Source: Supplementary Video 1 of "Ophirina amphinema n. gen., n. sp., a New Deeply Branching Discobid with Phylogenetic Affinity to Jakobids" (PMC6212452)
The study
The authors isolated a small free-living marine flagellate, Ophirina amphinema (strain JB), from a lagoon in the Solomon Islands. They describe it by light and electron microscopy and use gene and mitochondrial genome sequences to ask where it belongs among eukaryotes.

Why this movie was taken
It is part of the basic description of living cells. It shows two cells of the form the authors call the suspension type, one of two cell forms in the culture; this form has two flagella, each about as long as the cell. Cells are about 4 µm long and have a ventral feeding groove. Live cells were observed untreated and unstained with differential interference contrast (Nomarski) optics, so grey relief reflects optical differences, not a marker; any colour tint is not a label. Single panel. No clock or scale bar is visible in the frames seen; frame interval and playback speed are not stated. Many frames are repeats (about 443 distinct of 1328).

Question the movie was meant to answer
How do living cells of this form, and their flagella, behave over time?

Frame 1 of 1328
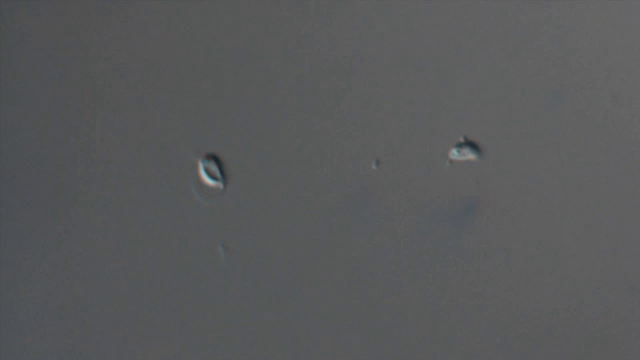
Two free-living flagellates, each about 4 µm long, make up the system: single cells that carry two flagella and a ventral groove for feeding. In other flagellates with this body plan, the groove captures bacteria. The posterior flagellum beats in or along it and draws water through, suspended prey is carried in and engulfed by phagocytosis, and the anterior flagellum mostly helps with swimming and steering. Dynein sliding along the axonemal microtubules, powered by ATP, drives such beating. Whether this suspension form uses its flagella for feeding currents, swimming or both is what watching live, untreated cells can show.

At this moment the two cells lie well apart and present different sides. One is oval and tapers to a point, and its rims enclose a lens-shaped hollow that is probably the ventral groove, although Nomarski shading can mimic a depression. A faint arc sweeping outside its tapered half is probably a flagellum in mid-bend. The other cell looks half-domed with one flat side, which fits a groove-bearing cell seen in profile, and small projections at its edge may be flagellar bases or adhering particles. The tiny bodies nearby could be bacterial prey. A single frame cannot establish beating, swimming or attachment.

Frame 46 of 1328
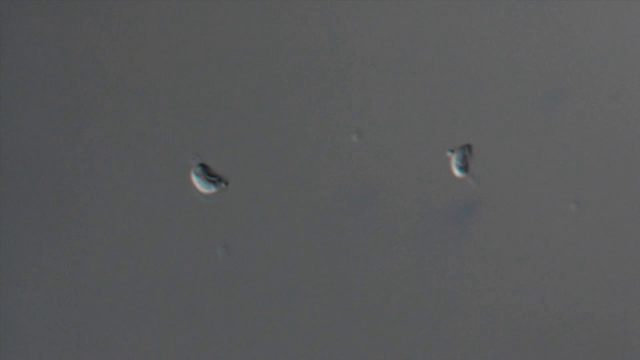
Both cells stay within a fraction of a body length but keep turning, so over this interval they are rotating rather than swimming away. Water stops a cell this small almost instantly, so the turning is probably driven by continuing flagellar beat, though drift or a loose tether to the glass could contribute.

The oval cell first rocks repeatedly, its lens-shaped hollow alternating with lengthwise ridges. It then shifts by about a third of a body length, comes back, and ends in profile with a domed back and a notched opposite side. That changing relief supports a real ventral groove, and one of the ridges may be the posterior flagellum lying in it. A thin thread at the end away from the taper is probably one flagellum. While the body is displaced, the arc near the taper shows as a complete thin curve, so it is more likely the other flagellum held in a standing bend than the passing mid-bend I suggested.

The second cell flips back and forth between lying flat and standing upright before it stays upright, and a fine flagellum now trails from its narrow end. No particle is seen entering either groove.

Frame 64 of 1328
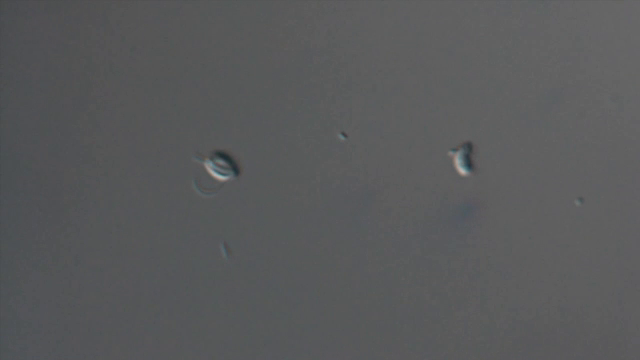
The oval cell works in its groove and then flips: a strand over the concavity bows up at once from its former course, the taper swings round slowly, and the body abruptly rolls dome-out and shifts by about two-thirds of a body length. This start-and-stop turning fits flagellar forces on a cell that is weakly held or balanced between opposing thrusts, although drift could add to it.

A further roll brings the hollow back into view as a lens-shaped depression with a lengthwise ridge, strengthening the case for a ventral groove. One flagellum now joins the cell at the taper and arches back outside the body; a short thread projects from the opposite end. If the taper is anterior, the arc is probably the recurved anterior flagellum and the thread the posterior flagellum leaving the groove, with the ridge perhaps its shaft or a fold of the groove. Sharper focus partly explains this clarity.

The second cell merely rocks, and its trailing flagellum fades from view. The rod-shaped, probably bacterial, body near the oval cell stays put. It may be resting on the glass, so its stillness says little about a feeding current.

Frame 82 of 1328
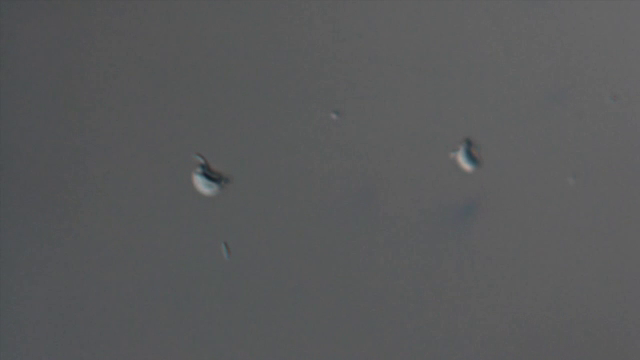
The oval cell completes a quick roll early in this interval and then holds its new pose, so its turning comes in bursts separated by rests. A burst may follow a brief imbalance between the two flagella, or the release of a weak contact with the glass.

The roll brings the cell into profile: a smooth, probably dorsal dome lies opposite a concave side with a ridge along it, the best support so far for a ventral groove. The body moves back over the place where the outer arc lay, and the arc disappears from view, so that flagellum is probably hidden by the cell or out of focus. The thread at the end away from the taper now curves above the groove side and stays nearly steady, which gives no clear sign of a large beat. That end could equally be anterior, so my earlier polarity remains unsettled.

The second cell only rocks. A small particle between the cells drifts, but the nearby rod stays put, and neither cell captures anything.

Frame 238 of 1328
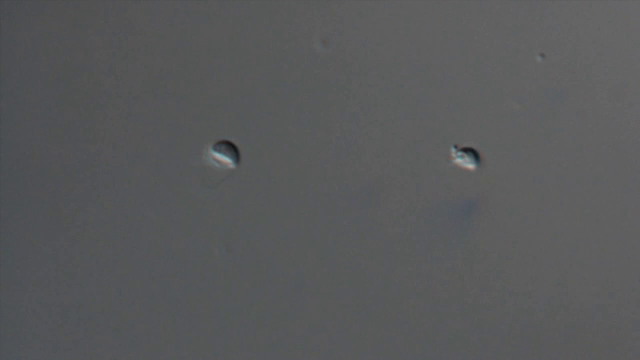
The second cell makes the largest move of the interval: it lurches about four-fifths of a body length away from the dot beside it, then springs more than halfway back and settles half-domed. As it leaves, the dot proves to be the end of a thin filament running to the body, so the dot is part of a flagellum rather than an adhering particle. The dot follows only part of the way, which suggests that this flagellum is loosely held, probably on the glass, and checks the cell, although flagellar thrust could also have reversed.

The oval cell rolls slightly, its curved thread fading, then mostly holds its groove-side profile, with a small knob at the taper that may be a flagellum seen partly end-on. The strand across its concavity keeps changing shape and more than once bows up while the body hardly moves, as expected of a flagellum beating along the groove. At the end the cell abruptly flips, so its dome faces the opposite way, and moves about two-thirds of a body length. A haze now hugs the groove side, perhaps a fast beat or defocus, and a fine filament loops outside it.

Free particles drift slowly in roughly one direction, and far more slowly than either jump. The rod fades where it lay, probably leaving focus, so it was not captured.

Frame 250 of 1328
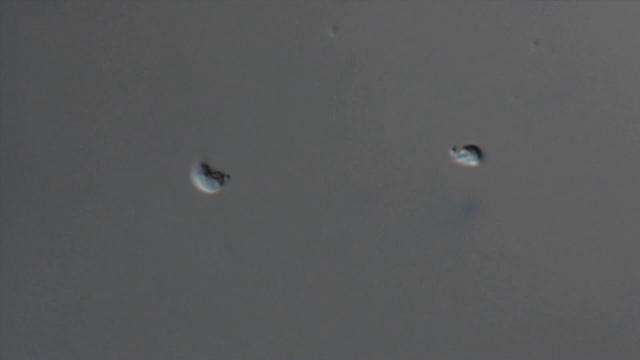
The oval cell ends its brief excursion and snaps back to the place and pose it had left, with its feeding groove in profile. It first holds its displaced pose while the filament from its tapered end swings slightly farther from the groove side. It then swings its dome around to face almost the opposite way, covering about three-quarters of a body length before stopping. The free particles drift the other way and much more slowly, so flow did not bring it back. Recoil of a loosely held flagellum or a new balance of flagellar thrust could have done so, and the movie does not separate them.

After the return, a strand arches across the concave side, then lies as a kinked line while the body barely moves. This is probably the posterior flagellum bending in the groove, as in feeding beats of related groove-bearing flagellates, although a slight roll could contribute.

The second cell only tilts, and its dot stays with it. No capture is visible.

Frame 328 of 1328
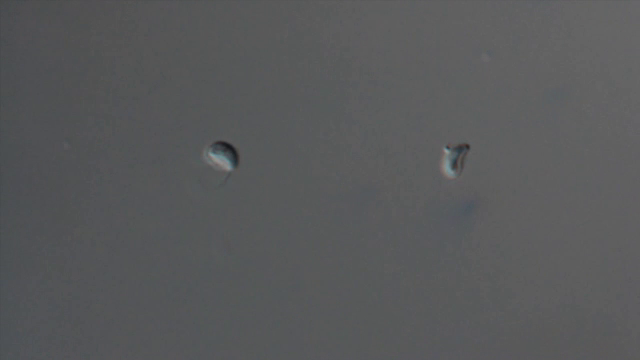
The cells turn at different times, so each is probably driven by its own flagella rather than by a shared flow. The oval cell spends most of the interval poised with its groove in profile. The strand in the concavity changes its kink and height from one image to the next, and at times it bows into an arch with a clear gap beneath while the body moves only a small fraction of its length. This supports a flagellum beating in the groove of a stationary cell, with strokes too quick for these images to follow.

Meanwhile the second cell twice jerks back from its dot, drawing out a short filament, and returns each time. It then flips from half-domed to upright, where a thread at its narrow end repeatedly shows and vanishes, and settles with two knobs at its upper end and a lengthwise cleft, probably its own groove.

At the very end the oval cell flips dome-out again, by about two-thirds of a body length and into almost the same displaced position as before. A curved flagellum now extends from its tapered end, suggesting that the knob held there earlier was this flagellum seen partly end-on. The particle drift runs roughly the same way but is far too slow to explain the jump. No capture is seen.

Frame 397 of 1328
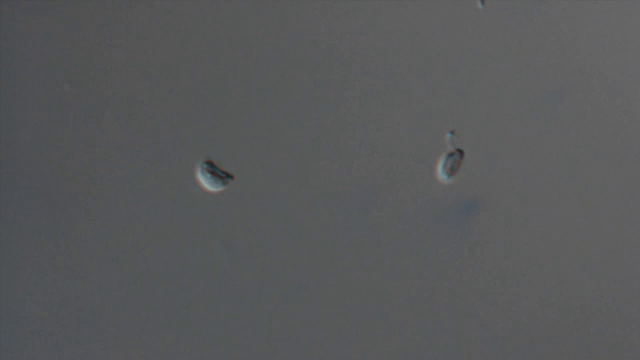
The oval cell now switches back and forth between two poses, so its apparent excursions are probably pivots rather than swimming. It rolls from dome-out to groove-in-profile, holds that pose for most of the interval, flips out again to almost exactly its former displaced place, then returns to profile. Its tapered end moves least, suggesting a weak hold there, perhaps through a flagellum, although balanced thrust could do the same. In the long hold, the strand in the groove stays kinked for much of the time while the taper's knob shifts outward. After the last flip the strand lies much straighter, probably the posterior flagellum in another bend, though viewing angle may contribute.

The second cell's trailing thread appears, vanishes and reappears at its narrow end, consistent with a flagellum bending or leaving focus. The cell then rolls to show an oval hollow, and a stalk tipped by a dot extends from the opposite end, so its knob was again this other flagellum, foreshortened. Neither cell captures prey.

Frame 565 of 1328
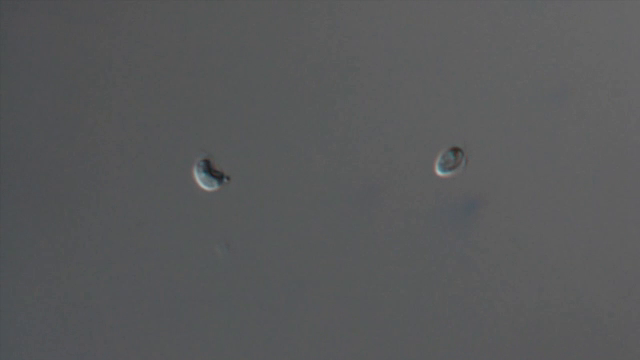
The oval cell keeps returning to one working posture but leaves it three times, flipping dome-out by roughly two-thirds of a body length and dropping back within a few images. It lands each time at nearly the same place, and the thin looped flagellum from its taper is exposed where the body had been. This repeated out-and-back motion fits a cell loosely held through that flagellum, although a stereotyped stroke could also produce it.

Between flips the body is almost still, groove in profile, while the flagellum across the groove keeps changing shape: straight, kinked, low in the concavity, or bowed into a high arch with a clear gap beneath. The arches come and go from one image to the next while the body moves only a few hundredths of its length, so rolling alone is unlikely to explain them. This is the strongest evidence yet for active beating of the posterior flagellum along the groove. It is too fast here to give a rate or direction.

The second cell first lurches about two-thirds of a body length from its dot-tipped stalk, drawing it out into a long curved flagellum, then returns. It rests afterwards with its hollow facing us, a short thread repeatedly showing and fading.

The blurred rod near the oval cell has not moved and is probably on the glass, so it says little about a feeding current. No capture is visible.

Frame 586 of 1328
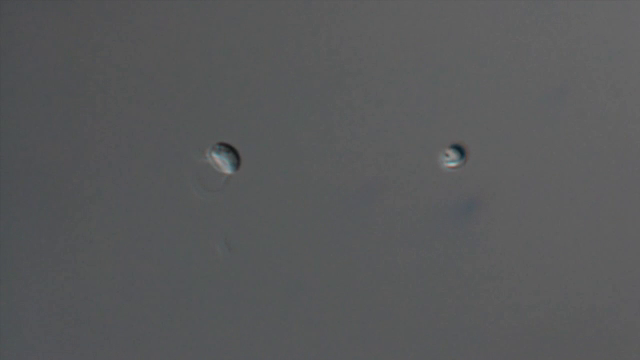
The oval cell leaves its working posture yet again, in two quick steps, which keeps to its pattern of rests broken by excursions. It stays in profile at first, the strand sinking low, then rolls to show its groove face-on, as a lens-shaped hollow with a curved fold or flagellum along it. After a brief pause it rolls again into an oblique, dome-out view, and the whole excursion covers about two-thirds of a body length.

As the cell leaves profile, the knob at its taper is replaced by a flagellum that loops outward and curves back beside the body, supporting the idea that the knob was this flagellum foreshortened. The loop stays almost where it was while the body moves, so the flagellum may be lightly held against the glass, acting as a pivot, although a blurred repeating sweep could look similar. A short thread at the opposite end is probably the other flagellum.

The second cell tilts to a narrower profile, then turns nearly end-on at about the time of the oval cell's second roll. A shared disturbance could have moved both. The nearby rod stays still, but it is probably resting on the glass and cannot exclude this; their separate turns at other times make independent flagellar forces likelier. No prey is captured.

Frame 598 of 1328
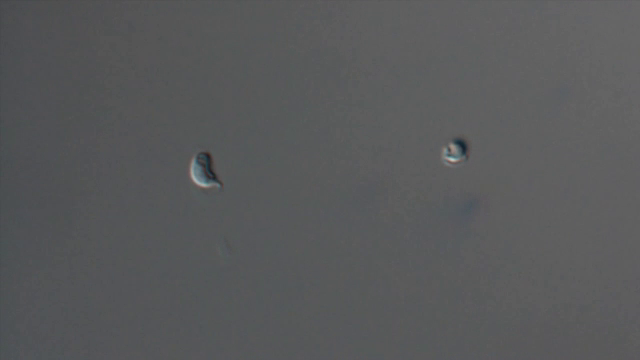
The oval cell pivots back into its working posture, and the strand across its groove then sinks. It rests briefly, then swings abruptly through about half a body length while its tapered end stays almost in place. That supports a weak hold near the taper, perhaps through a flagellum, over free swimming. The looped flagellum disappears and the knob returns at the taper, again consistent with one flagellum seen foreshortened, although a faint haze beyond the dome could be part of it out of focus.

Just after the flip, the strand arches high over the concavity with a clear gap beneath. It then flattens into a kinked line close to the groove floor, probably a bend of the posterior flagellum in a feeding beat. The body also narrows and turns slowly as the taper shifts, so rolling may explain part of this collapse.

The second cell stays nearly end-on through the flip, making shared flow an unlikely cause. The nearby rod holds its place, and no capture is visible.

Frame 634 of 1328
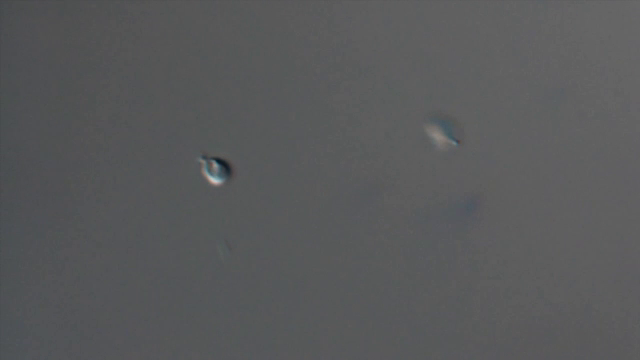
The second cell breaks its hold and makes another sudden excursion, like its earlier lurches away from a flagellum. It stays nearly end-on for most of the interval, then a looped flagellum shows beside it and the body becomes elongated and blurred, shifting by more than half a body length. The oval cell stays sharp and nearly still, so the second cell has itself changed depth rather than been carried by flow or refocusing. A small dark point at the end of its tail stays crisp. At first it holds its place while the body draws away, as a flagellar tip held near the focal plane would, but at the end it shifts too, so any hold has slipped or been released. Flagellar thrust probably pulls the cell away.

Earlier, the oval cell snaps out of groove-profile by about two-thirds of a body length into a rounded, more end-on view. Its projecting flagellum then swings to the other side as the body shifts back partway and its hollow reopens in a new orientation. The whole cell moves, taper included, so any hold there must be loose or a flexible tether rather than a fixed pivot. No prey is captured.

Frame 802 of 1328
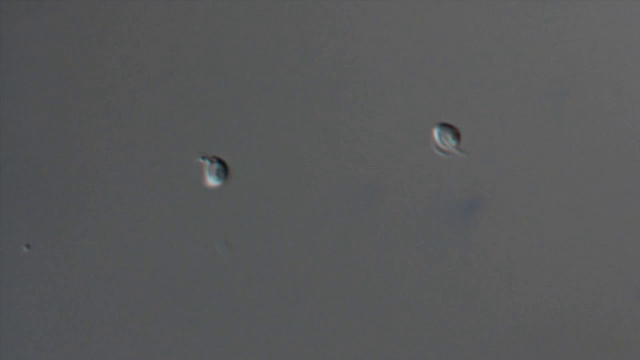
The second cell returns to the focal plane, so its plunge was a brief excursion rather than the start of swimming, and it then begins a series of sharp hops. It reappears rounded, with a thread at one end and a second short flagellum standing off beside it. It mostly rests as a lens with its groove exposed, a ridge in the groove running on into the thread. Several times the body suddenly rounds up and hops sideways, by up to about half a body length, and is back by the next image or two. Each hop uncovers a wide curved flagellum lying where the body had been, while the thread still projects from the other side. Two separate flagella are therefore in view: the thread is probably the posterior one leaving the groove, and the loop the recurved anterior one, which stays nearly in place as if held. At the end the cell turns oblique, with this curved flagellum close along its edge.

The oval cell rocks by small amounts, its hollow repeatedly narrowing and reopening, while its dot-tipped flagellum stays extended in nearly the same place. That suits a loose hold through this flagellum, but balanced thrust remains possible. A distant particle drifts past, and no capture is seen.

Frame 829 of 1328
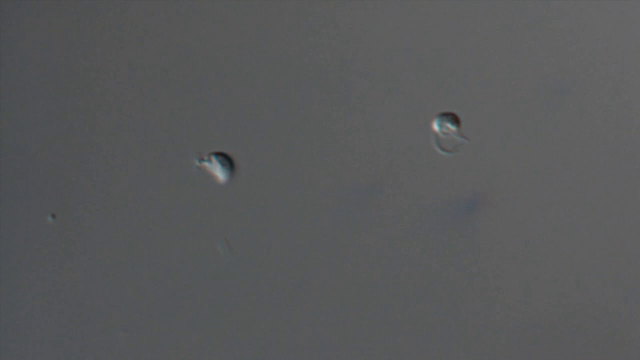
The second cell hops off its looped flagellum again, showing both flagella at once. It rests groove-face-on, its end thread fading and returning, then becomes oblique with the curved flagellum just visible along its edge. At the end the body becomes compact and moves about a third of a body length away from that edge, so the curved flagellum opens into a wide loop while the thread projects from the other side. The loop stays nearly where it lay, so the gap comes mostly from movement of the body rather than from a flagellum sweeping outward. This fits a held, recurved anterior flagellum and a free posterior one leaving the groove, although which is which is inferred.

The oval cell rocks back and forth. Once, its dot-tipped flagellum swings away from the groove side while the body shifts slightly the other way, and both then return. The dot moves about as far as the body, so here the flagellum itself bends and is not a fixed anchor. A particle drifts steadily nearer but remains several body lengths away, so background drift explains it at least as well as a feeding current. No capture is visible.

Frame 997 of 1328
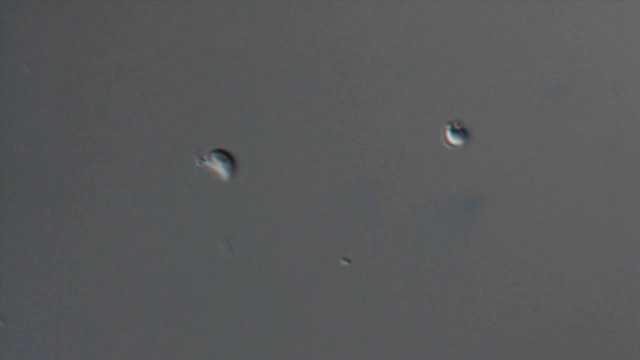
The second cell repeats its hop many times: it rests as a lens with the groove exposed, suddenly rounds up and moves a quarter to two-thirds of a body length, then drops back, often by the next image. Each hop leaves a wide flagellar loop behind at almost the same place, however far the body goes, while a thread projects from the groove's other end. The loop is therefore probably a flagellum held near the glass, most likely the recurved anterior one, and the thread the posterior one. Brief thrust against a flexible hold, followed by recoil, would explain the rhythm, though a regular reversing stroke could too. Viewing angle still matters, because the loop is hidden whenever the body lies over it. After the last hops the cell swings crosswise and ends compact, with an arc close against it.

The oval cell barely rocks, its groove in profile and its flagellum extended. Once this flagellum opens into a broad loop, its dot moving nearly half a body length while the body moves only slightly, and then it closes again. That is direct evidence that the flagellum bends on its own. A rod-like particle, perhaps a bacterium, drifts slowly into focus between the cells but stays several body lengths from both, giving no sign of capture.

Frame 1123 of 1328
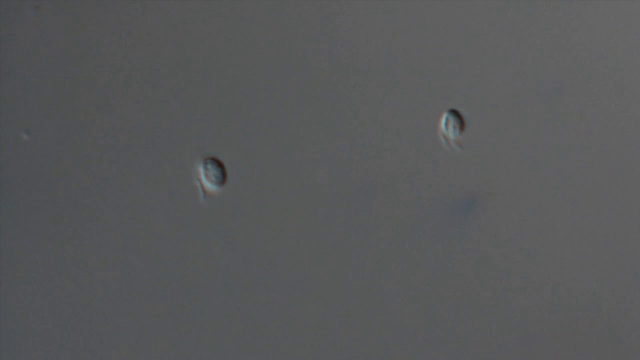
The second cell makes another excursion and then resumes hopping, and its two flagella are now seen side by side. It first shoots about two-thirds of a body length away and out of focus while a looped flagellum straightens behind it to a sharp dot that stays near its old place. This is strong support for a flexible hold through that flagellum. The cell returns, settles as a lens with its groove exposed, and hops at intervals. When the body is displaced or tilted, two threads trail from the same side: one continues the groove's ridge and is probably the posterior flagellum, and the other is the limb of the loop, probably the recurved anterior flagellum.

The oval cell holds its groove-profile posture for most of the interval. Once its dot swings out from the groove side and back while the body hardly moves, and later the double-dotted projection becomes a straighter, pointed line, so the flagella are bending. It then rolls abruptly, shifts by less than a body length, and its flagellum swings to trail beside the other end. In this cell the flagellum's tip moves too, so it is no fixed anchor.

The rod between the cells drifts past and fades, several body lengths away; no capture is visible.

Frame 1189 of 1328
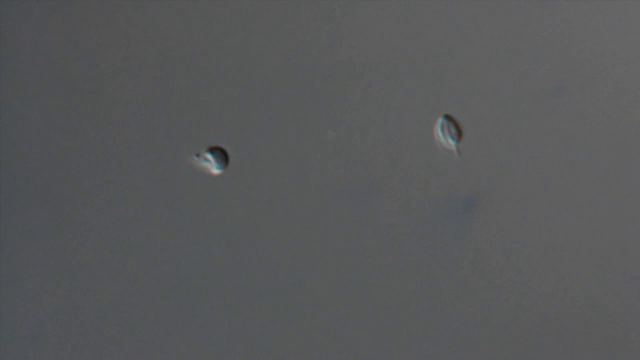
The oval cell makes two quick turns, then settles back into its station-holding posture. It first flips dome-out, with a dot beside its groove side, and shifts by a little over half a body length. Its dot-tipped projection and groove side then swing together through roughly a quarter turn. That joint movement means the whole cell rotated, rather than a flagellum sweeping around a still body, and unequal flagellar thrust is a likely cause.

The cell then holds its place while a strand between the projection and the groove's far end repeatedly bows away from the body and closes against it, through small rolls or a bending flagellum. At the end the projection lengthens into a hazy point. This may be a flagellum coming into side view or beating too fast to resolve.

The second cell keeps hopping. Several times it rounds up and moves by up to about two-fifths of a body length, exposing its flagellar loop together with a separate thread, and each time returns to a lens with its groove and ridge in view. The two threads come apart when the body is displaced, so they are probably the two flagella rather than one bent one. In the resting pose at the end a single thread remains, the loop again lying along the body. No capture is visible.

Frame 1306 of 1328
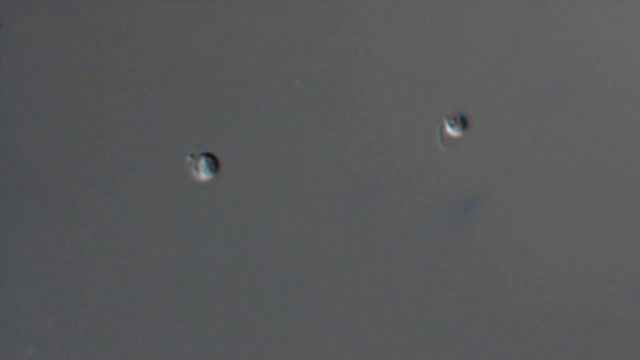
Both cells now repeatedly uncover a looped flagellum, but in different ways. In the oval cell a filament opens off the groove side into a loop up to nearly a body width across, ends in a dot, and closes again. This happens many times, usually from one image to the next, while the body turns only a little and shifts by a small fraction of its length, so the flagellum probably bends actively, though slight tilting may help reveal it. A fainter thread stands at the opposite end of the groove. The two are probably separate flagella, the loop perhaps the recurved anterior one and the thread the posterior one leaving the groove. When the loop closes, only a knob remains beside the rounded body.

The second cell keeps hopping off its loop. The body moves up to about half a body length or a little more while the loop stays close to its place and a separate thread projects from the other side, and then the cell drops back groove-face-on. After the largest hop it turns crosswise and becomes compact, an arc close beside it, and at the end it begins to rise off that arc again.

Both hold station. A faint rod a few body lengths from the oval cell does not move and is probably on the glass; no capture is visible.

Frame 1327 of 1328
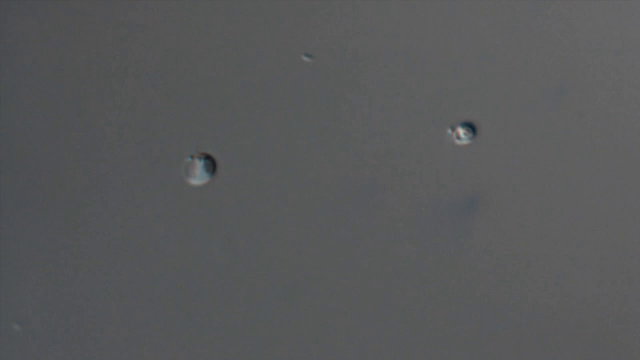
The second cell makes another brief excursion off the focal plane and returns, as it did earlier, so it still holds station rather than swimming away. Its body shifts by about three-quarters of a body length from the looped flagellum and blurs into a smooth lens, while the flagellum stays sharper, nearly in place, and straightens to a short thread. This fits a flexible, loosely held flagellum that is stretched and then brings the body back, in keeping with the cell's earlier excursions, although beating or tilt could do the same. The cell then rolls quickly through an upright, tapered view to a compact one, and a fine thread shows and fades beside a persistent knob, probably a flagellum seen partly end-on.

The oval cell rolls separately, briefly exposing its groove with a faint arc outside it, then rounds up again.

A rod, probably a bacterium, sharpens and drifts steadily past, approaching neither cell. The movie thus ends with bending flagella and repeated turning in place, but no visible capture and no evident long-range feeding current.

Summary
Each cell is a groove-bearing flagellate with two flagella, presumably driven by dynein. In related flagellates the posterior one beats along the groove and draws in bacteria, often while the cell is attached to a surface [PMC13128348]; that role is inferred here. Timing can be given only by frame number, because the frame interval is unknown.

Both cells hold station throughout, alternating rests with sudden out-and-back excursions of up to about four-fifths of a body length. The oval cell mostly rests with its groove in profile but flips dome-out and returns near frames 58–64, 238–241, 328–331, 385–388, 418–421, 475–478, 517–523, 580–589 and 604–610. In the rests a strand across the groove kinks, arches and sinks. By 616 it has taken a new orientation, which it largely keeps apart from turns at 1108–1141; from about 1204 a flagellum repeatedly opens into a loop off its groove side. The second cell lurches away from a flagellum and comes back near 160–172, 397–409, 625–637, 1018–1036 and 1309–1318. From 700 to 1279 it also makes many short hops, each uncovering a wide flagellar loop. The cells often move independently. Free particles drift slowly past, and no capture is visible.

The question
The movie answers it largely. Living suspension cells stay in place and reorient in bursts, whereas the swimming form in the paper's other movie crosses and leaves the field. The strand in the groove changes shape from one image to the next while the body barely moves (286, 298, 502, 538–562). This agrees with the authors' caption, which points to beating of the posterior flagellum along the groove. The second flagellum appears as a loop outside the body (58–64, 238–241 and 586 in the oval cell; 700–958 in the second), with a separate thread at the groove's other end in the clearest views.

Beat rate and wave direction remain unresolved, because the strokes change between successive images. The identity of the loop as the anterior flagellum is an inference. Feeding is not demonstrated.

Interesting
1. A flagellum, probably the recurved anterior one, may loosely tether the cell. The second cell's loop stays within a small fraction of a body length while the body hops by a quarter to two-thirds of its length, and the flagellum's end holds its place during the 1018–1021 and 1309–1315 excursions. Other flagellates do attach by a flagellum [PMC12423646]. The hold gives way at times (634), and the oval cell's dot moves freely (823, 988). I am moderately confident for the second cell and less so for the oval one. Focusing on the glass, gentle flow or non-stick coatings would test it.

2. The two flagella may divide the work: one beats in the groove while the other holds or repositions the cell. Confidence is moderate for two separate flagella and low for their roles. High-speed imaging of cells in profile, with bacteria-sized beads, would test it.

3. Any feeding current is not tested well here. The rod that stays near the oval cell hardly moves in the whole movie and is probably on the glass, and free particles pass only at several body lengths. Particle tracking with dense tracers, with and without bacteria, would map the current and any capture.

